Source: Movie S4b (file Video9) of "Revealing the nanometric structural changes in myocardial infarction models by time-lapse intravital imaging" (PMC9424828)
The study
The authors develop two-photon imaging of the beating heart in living mice, opened through the chest wall, and use it to study heart muscle cells in healthy animals and after myocardial infarction.

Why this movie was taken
It belongs to a pair testing motion control. S4a uses only a tissue stabiliser (a ring with a glass coverslip resting on the heart); S4b adds ECG synchronisation, in which the R wave triggers image acquisition at a set phase of each heartbeat. One panel, red signal. The dye is not stated for this movie; elsewhere the membrane dye di-2-anepeq is shown in red. The animal's condition is not stated. The printed clock runs from 0.000 to 1.857 s. The printed scale bar is 50 µm, although the legend says 200 µm.

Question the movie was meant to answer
How much do the position, shape and sharpness of the imaged tissue vary between frames under this motion-control setup?

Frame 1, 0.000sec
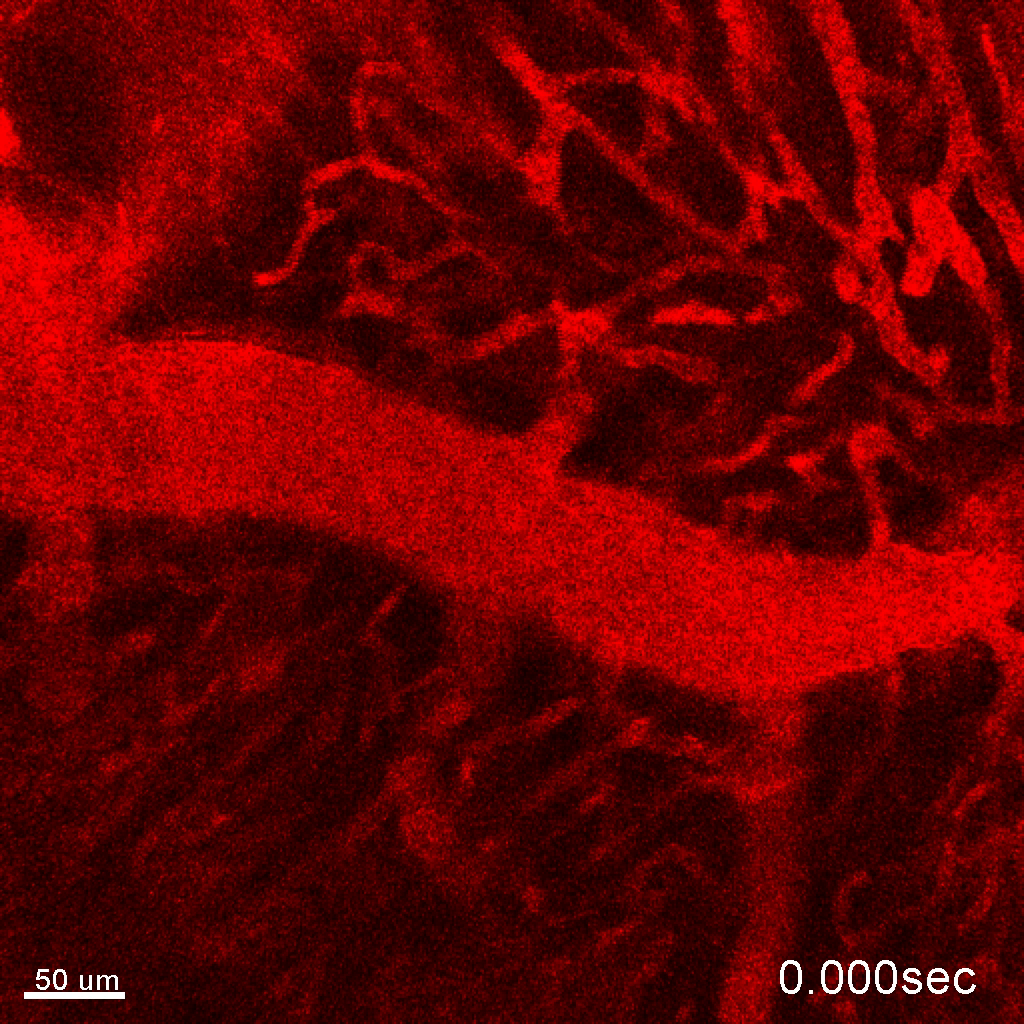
This is the outer wall of a living mouse ventricle, where coronary vessels supply and drain muscle that never stops contracting. The signal fills vessel lumens, so it most likely marks labelled plasma, although the dye is not stated. The dark spaces between vessels are then mainly heart muscle cells that exclude it.

A large coronary vessel, roughly 80 µm across by the printed bar, crosses the tissue. Narrow vessels join it directly, which suggests a vein collecting from the capillary bed, but flow direction cannot be read from one frame. Above it, capillaries branch and reconnect, in places running in parallel as they do between aligned muscle fibres. Most are about 6–14 µm wide, already generous for capillaries, so the 50 µm bar fits far better than 200 µm.

With each beat, fibres shorten and the wall thickens and twists, which normally displaces and squeezes these vessels. The stabiliser restrains the surface, and R-wave triggering, if it was used here, should sample the same mechanical phase each time. The test is whether the network returns to the same place and shape.

At this moment the vessel walls and many capillaries are continuous, so nothing jerked abruptly during the scan, but smooth motion could still have distorted it. Fainter capillaries below the vessel probably lie deeper or off focus.

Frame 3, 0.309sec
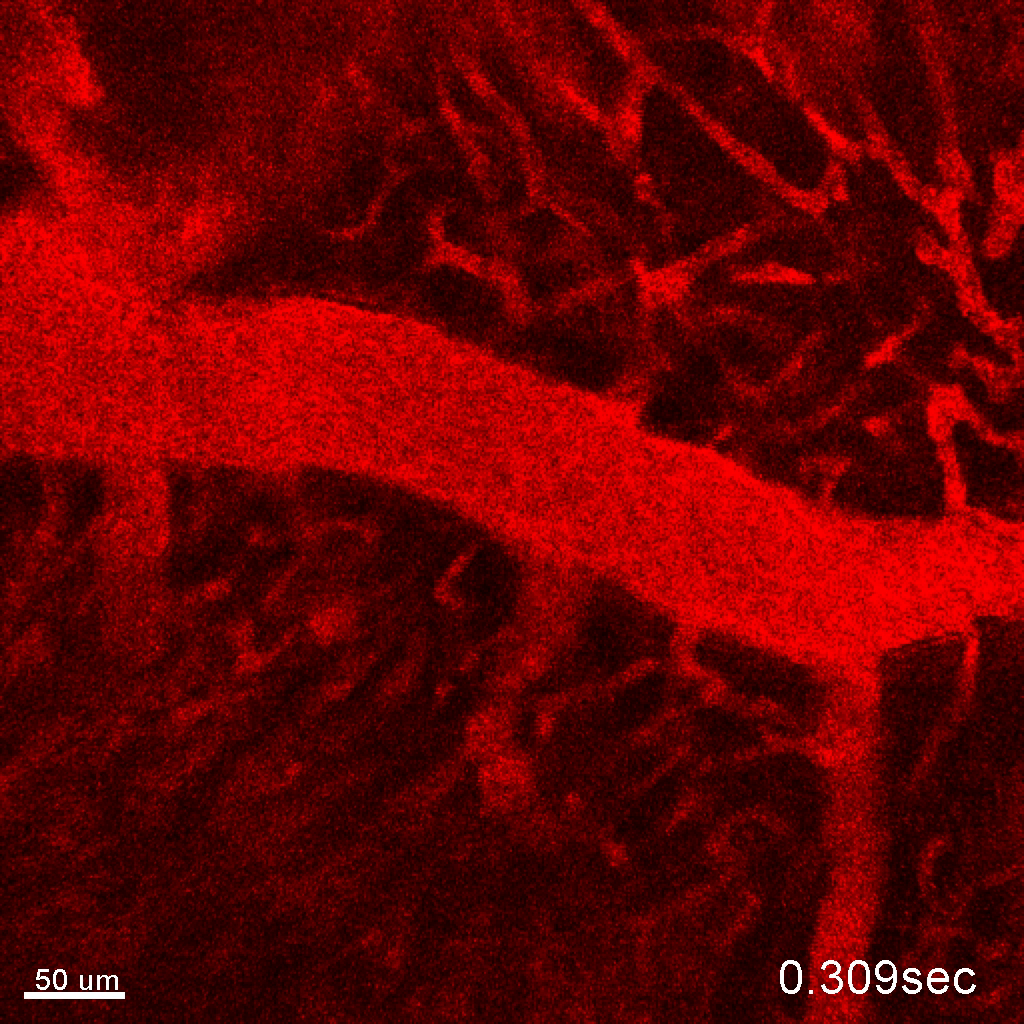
The ventricular wall has moved mostly as a block: the large vessel, its side branches and the neighbouring capillary junctions all shift in the same direction by roughly 45 µm on the printed bar. Branch spacing changes by less than 1% and the large vessel's calibre barely changes, so there is little sign that the muscle was caught at a very different degree of shortening. The picture stamped 0.154 s repeats the opening one almost exactly, so it is no evidence that the wall held still until then.

The wall also seems to have tilted or moved in depth. Side branches on the vessel's lower flank are now more distinct, supporting the earlier idea that this region was off focus, while some winding capillaries on the opposite flank fade. A change in plane explains this better than vessels filling or emptying.

A mouse heart beats about two or three times in 0.3 s. In another stabilised mouse heart, the beat moved tissue sideways by about 30 µm, while lung inflation moved it mainly in depth by about 10 µm (PMC6079295). A missed cardiac phase is therefore at least as plausible as breathing, but neither was recorded.

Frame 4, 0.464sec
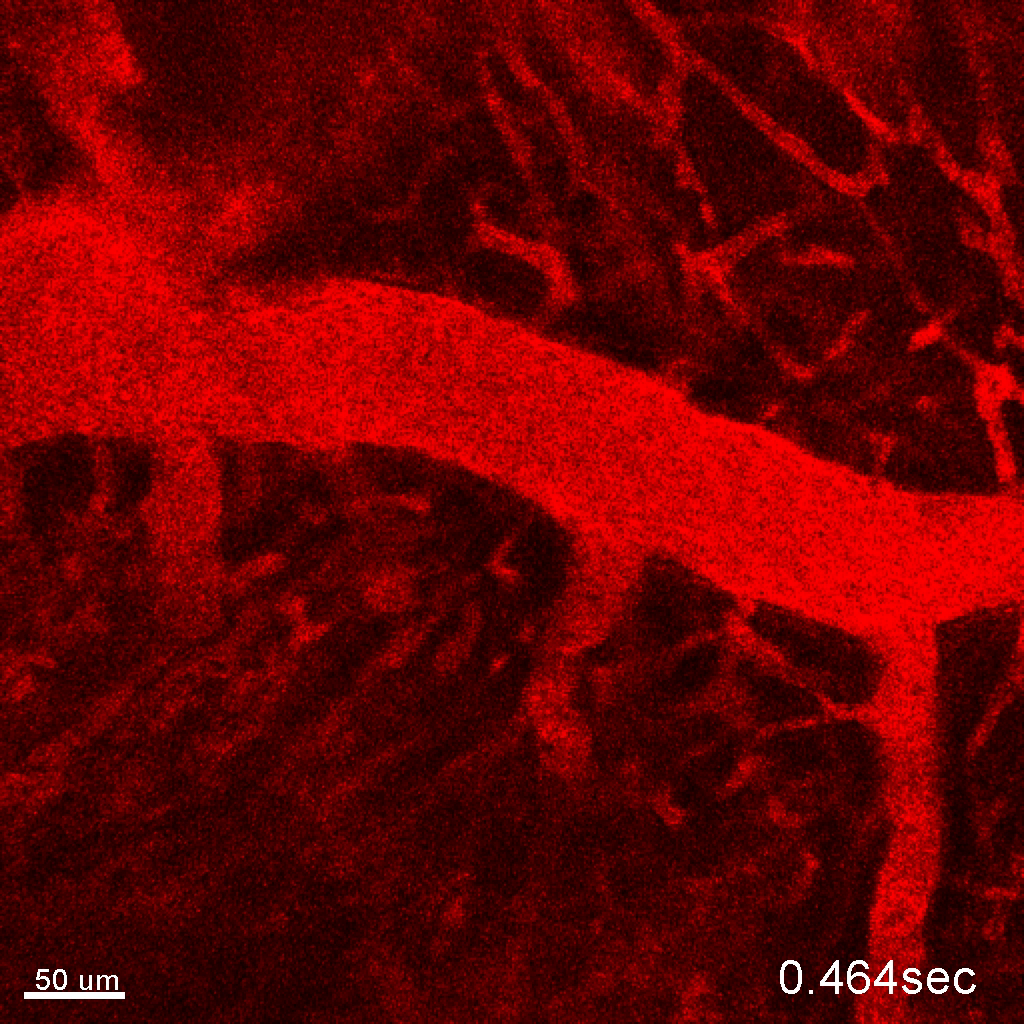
The ventricular wall has moved again in the same direction, by about 22 µm at the upper capillary mesh and 33 µm in the lower tissue on the printed bar. The large vessel, its three side branches and the capillary junctions above it travel together, and the vessel keeps its calibre and curve. The roughly 3% mismatch grows steadily down the field and hardly changes across it. That is what wall movement during a line-by-line scan would produce, although slight muscle stretch is possible; most of the step is carriage of the whole wall.

The optical section also meets slightly different tissue. On the lower flank, the middle branch is clearer at its mouth, and fine capillaries can now be followed into the largest branch. Across the vessel, parts of the capillary mesh fade while a small loop emerges. Such patchy gains and losses fit tilt or a depth shift, not changed perfusion.

An anaesthetised mouse heart beats about once or twice in 0.155 s, whereas a breath usually lasts longer. Part of a breath or a different cardiac phase could each carry the wall this far.

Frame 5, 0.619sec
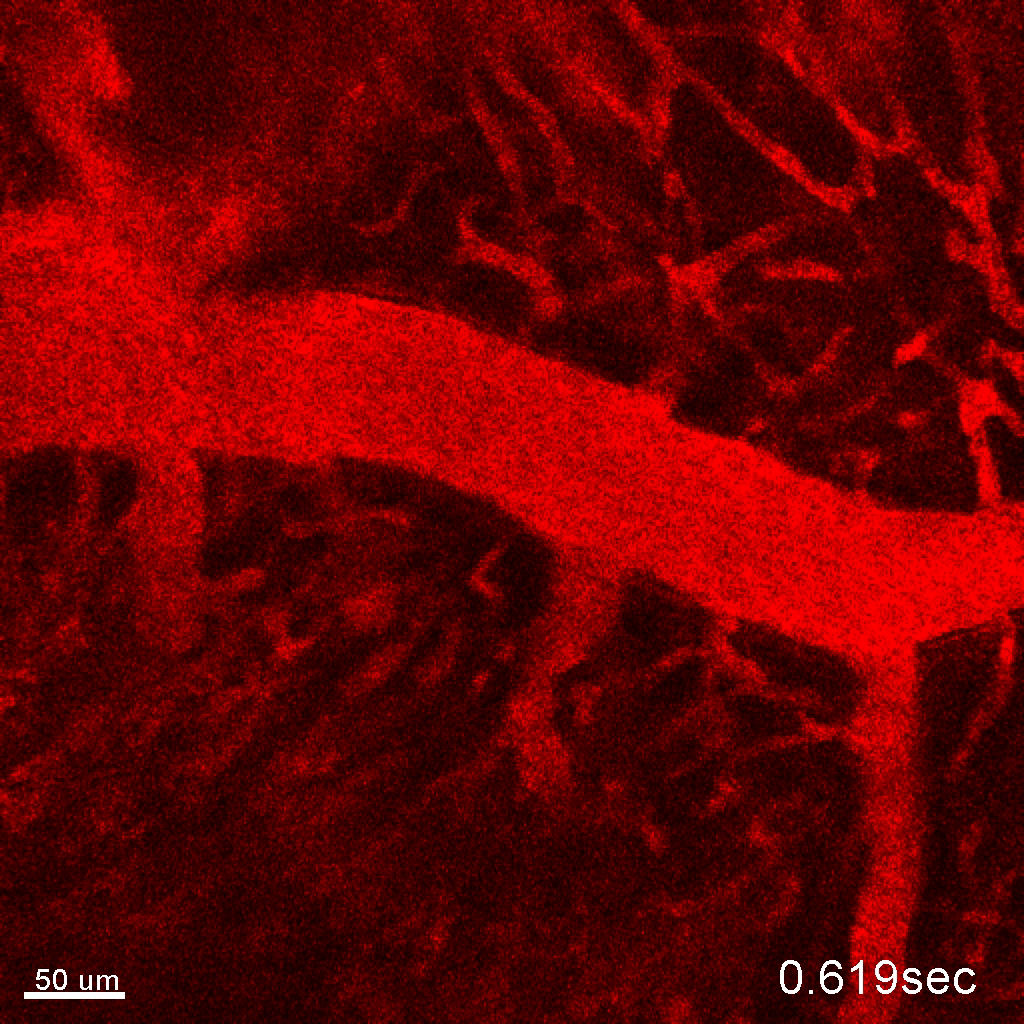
The ventricular wall has reversed: the large vessel, its side branches and the capillary junctions move together by about 9–13 µm on the printed bar, toward the lower tissue and the end where another broad vessel joins. This undoes roughly 40% of the previous step over the same time. A turn within 0.155 s, about one or two beats, suits slightly different cardiac phases, though a breath changing direction could also do it.

The shift is not perfectly rigid. Tissue below the large vessel moves slightly farther than the mesh above it, a difference of about 1% over the field. Slight muscle stretch, tilt, or wall movement while the scan progressed could each cause this. The vessel keeps its calibre and branch angles, so a large mismatch in contraction remains unlikely.

The plane has also swung partly back: a winding capillary that had dimmed re-emerges above the vessel, while the link between the two right-hand lower branches fades midway. Unchanged large branches argue against altered perfusion.

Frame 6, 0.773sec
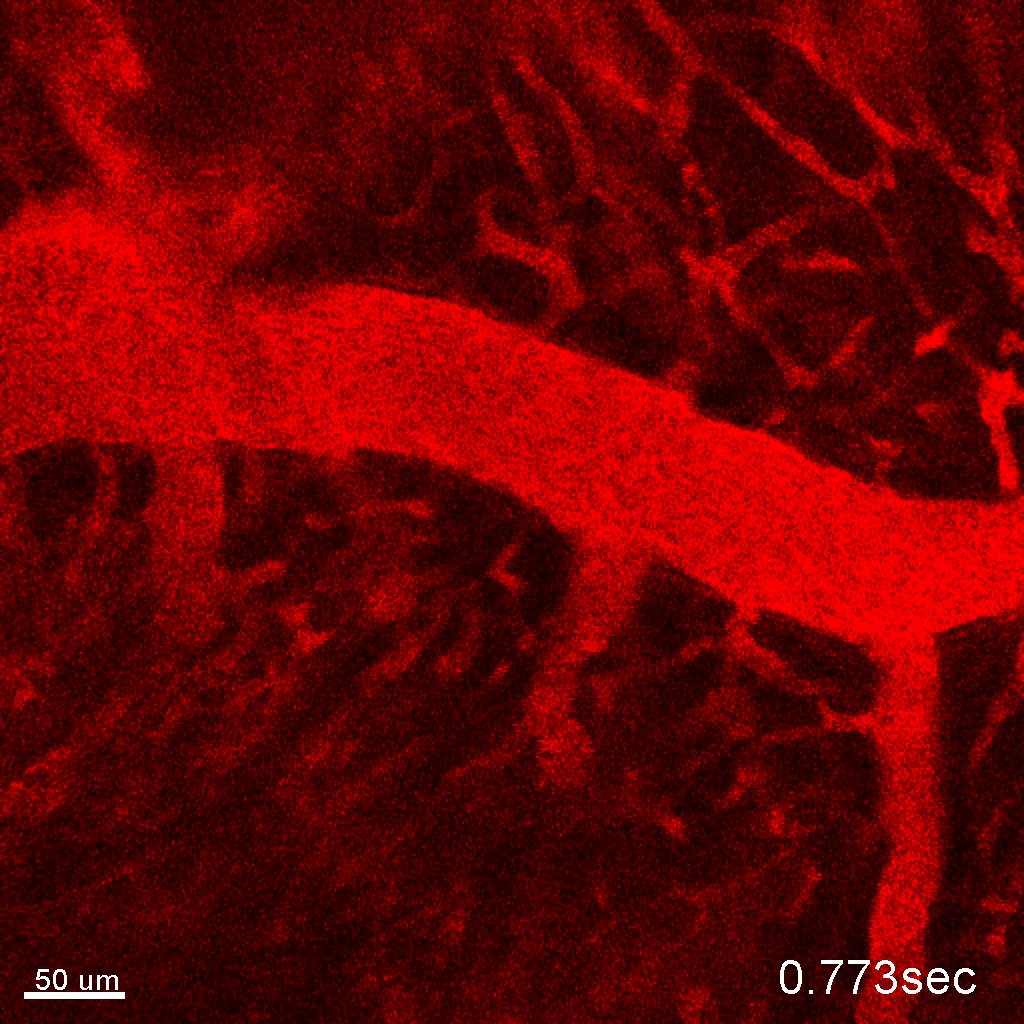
The ventricular wall has turned round again, moving about 11 µm on the printed bar toward its capillary mesh and the end with the widest lower branch. It comes to rest within about 4 µm of its place at 0.464 s, so the last two steps nearly cancel. The wall is now rocking to and fro. Alternate samples catching different cardiac phases would do this; with the chest open, the lungs are probably ventilated, but one push of the lungs is less likely to reverse so quickly. Slow settling under the stabiliser does not reverse direction.

Deformation stays very small. Displacements in the upper mesh and lower tissue agree within about 1 µm, a mismatch of at most 0.3% across the field, and vessel calibre and branch angles hold. This is nearly pure carriage, with no detectable muscle strain.

The plane rocks with the position: an arm linking the star-shaped junction to its neighbour is traceable again, while the winding capillary nearby fades, as at 0.464 s. Such opposite changes again favour a small depth shift over altered perfusion.

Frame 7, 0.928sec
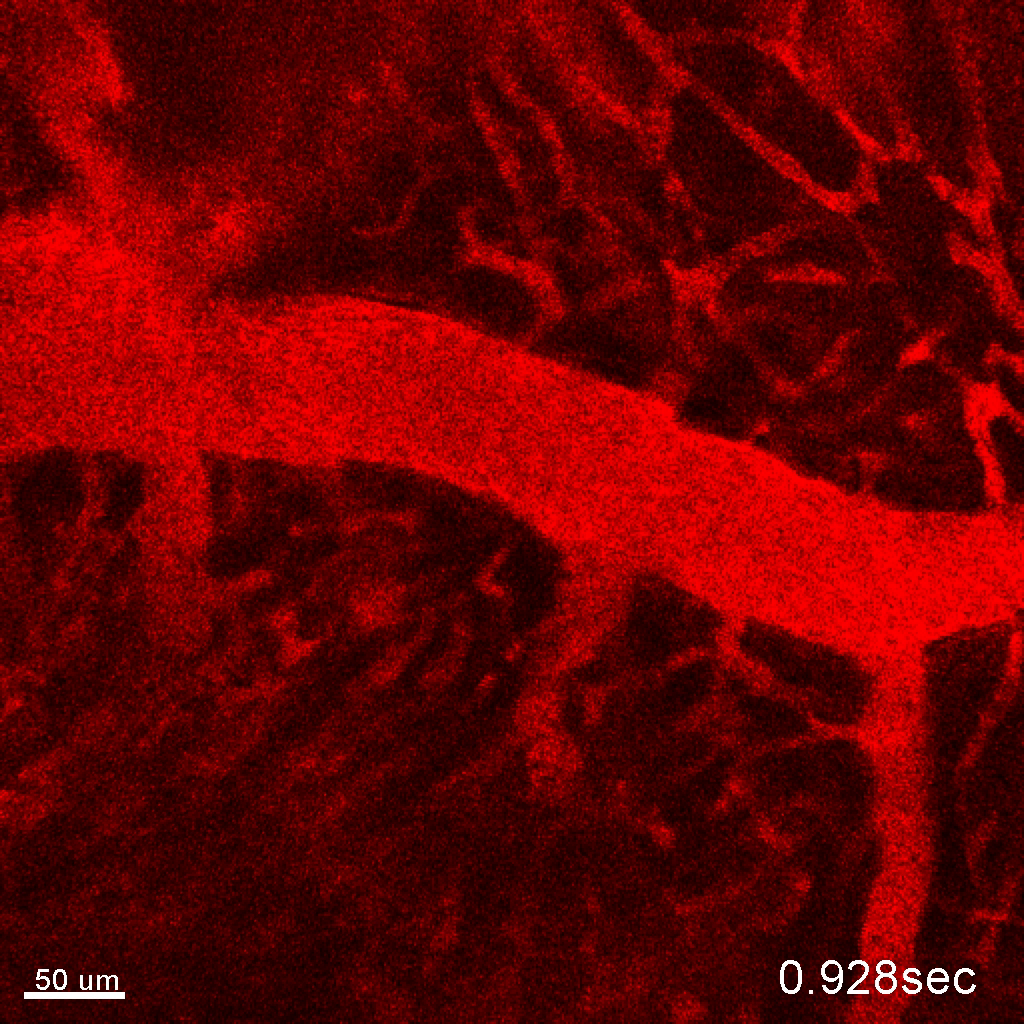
The ventricular wall has reversed a third time, moving as a block by roughly 8–10 µm on the printed bar. The large vessel, its branches and the capillary mesh head toward the lower tissue and the end where another broad vessel joins. They come within about 2–4 µm of their places at 0.619 s. The wall is therefore alternating between two nearby poses at successive samples. A regular mismatch between sampling and the heartbeat could produce this two-step pattern, but without an ECG trace it is only a guess.

The muscle shows no clear change in shortening: vessel calibre, branch angles and junction spacing hold within about 1%. The mesh now moves slightly farther than the lower tissue, the opposite of the earlier mismatch, so a steady stretch is unlikely.

The plane alternates too. The arm running down from the star-shaped junction fades midway and the winding capillary becomes clearer again, as at 0.619 s. Small shifts in depth or tilt that accompany the rocking explain this better than altered perfusion.

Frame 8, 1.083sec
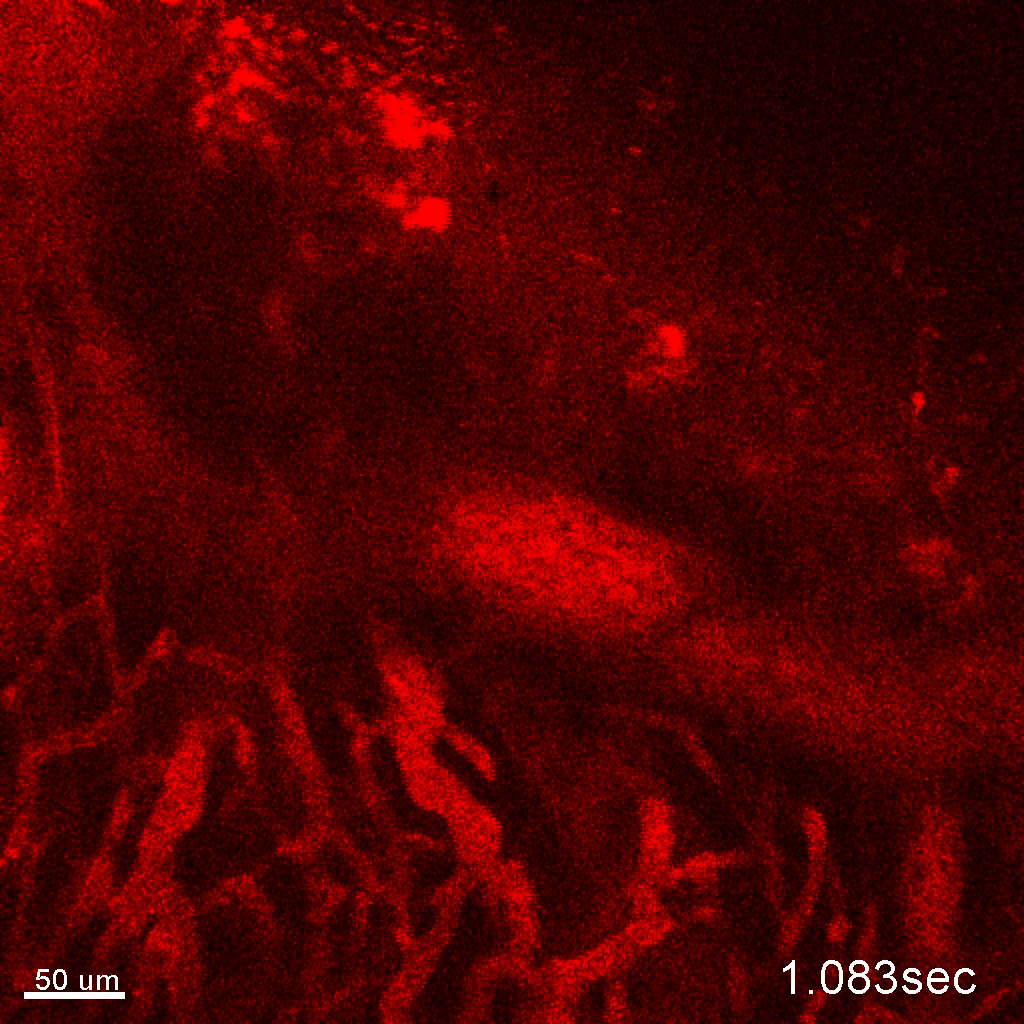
The ventricular wall has abruptly left the imaged plane, ending the small to-and-fro motion. The large vessel has shrunk to a soft-edged, lens-shaped patch and a faint band, and the capillary mesh above it is gone. Emptying is unlikely, since vessels in the lower tissue remain bright. The section more likely now grazes the large vessel or lies just outside it. If the band is the same vessel, the wall has also moved sideways by roughly 50–60 µm on the printed bar.

The lower tissue shows a sharp, branching network while the upper tissue shows only scattered bright clumps. The wall may have tilted, or its depth may have changed while the scan passed down the field. The clumps may be cells or debris near the epicardium, though their identity is unknown. If so, the section has shifted toward the surface, and the lower network is probably a shallower layer than the fine streaks seen there before.

A ventilator stroke or other breath could produce such a jump within 0.155 s. In another stabilised mouse heart, lung inflation moved the wall mainly in depth (PMC6079295). A badly mistimed beat remains possible, but gradual settling under the stabiliser cannot explain this step.

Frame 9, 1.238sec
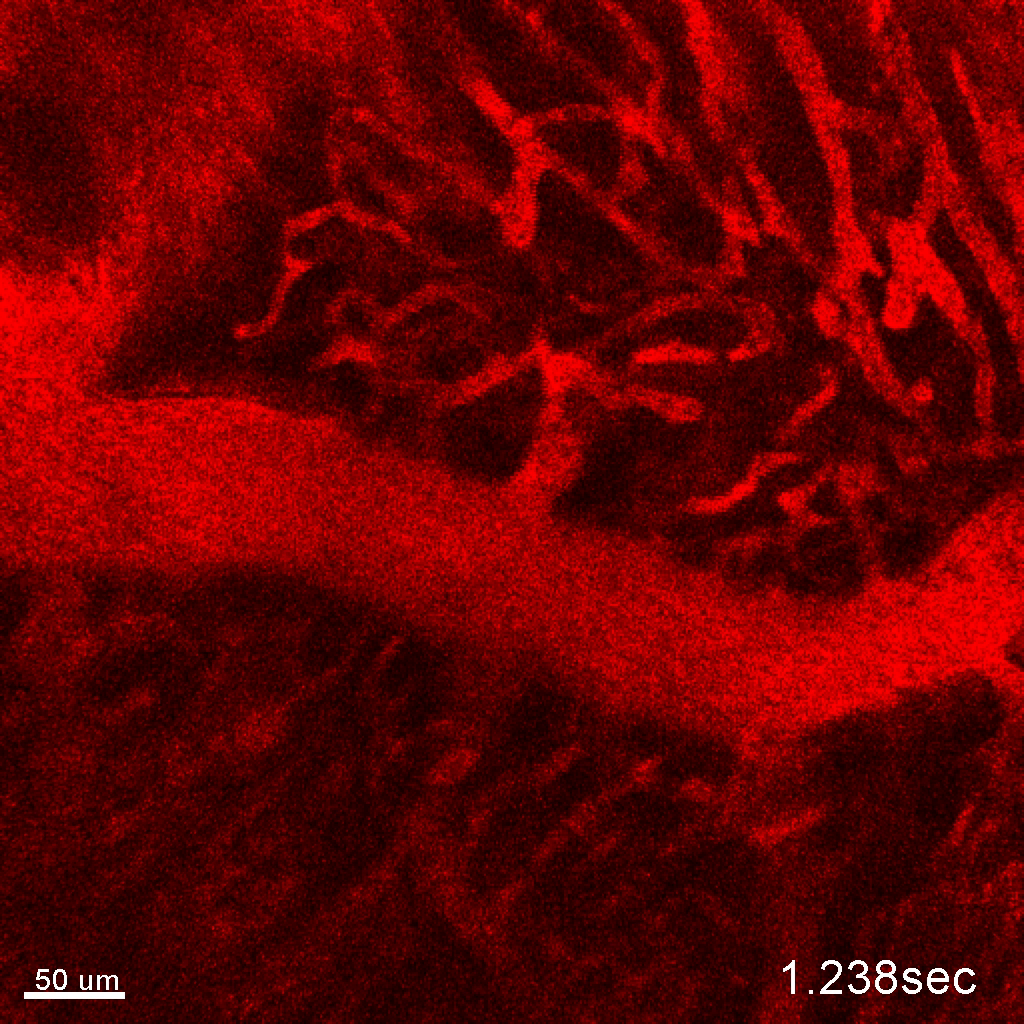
The ventricular wall has swung back into the imaged plane within one 0.155 s interval. The large vessel again crosses the tissue at about 80 µm on the printed bar, close to its opening calibre, and its star-shaped junction and capillary mesh are back. Such a complete recovery supports displacement, not emptying or collapse, as the cause of the previous loss.

Capillaries above the vessel are now distinct, while the tissue below, which held the sharp network a moment ago, shows only faint short streaks. The lower side branches seen from 0.309 to 0.928 s are also indistinct. The wall lies about 20–25 µm from its opening place but about 75–80 µm from its last place before the loss, and its mesh looks most like the opening one. A breath that lifts the wall out and lets it return near the opening pose would fit. A single excursion without a breathing trace cannot settle it.

Borders and parallel capillaries are continuous, yet the network is turned or skewed by about 2–3° from the opening pose. The muscle may have rotated, or the wall may have moved smoothly during the scan, so continuity does not prove it was still.

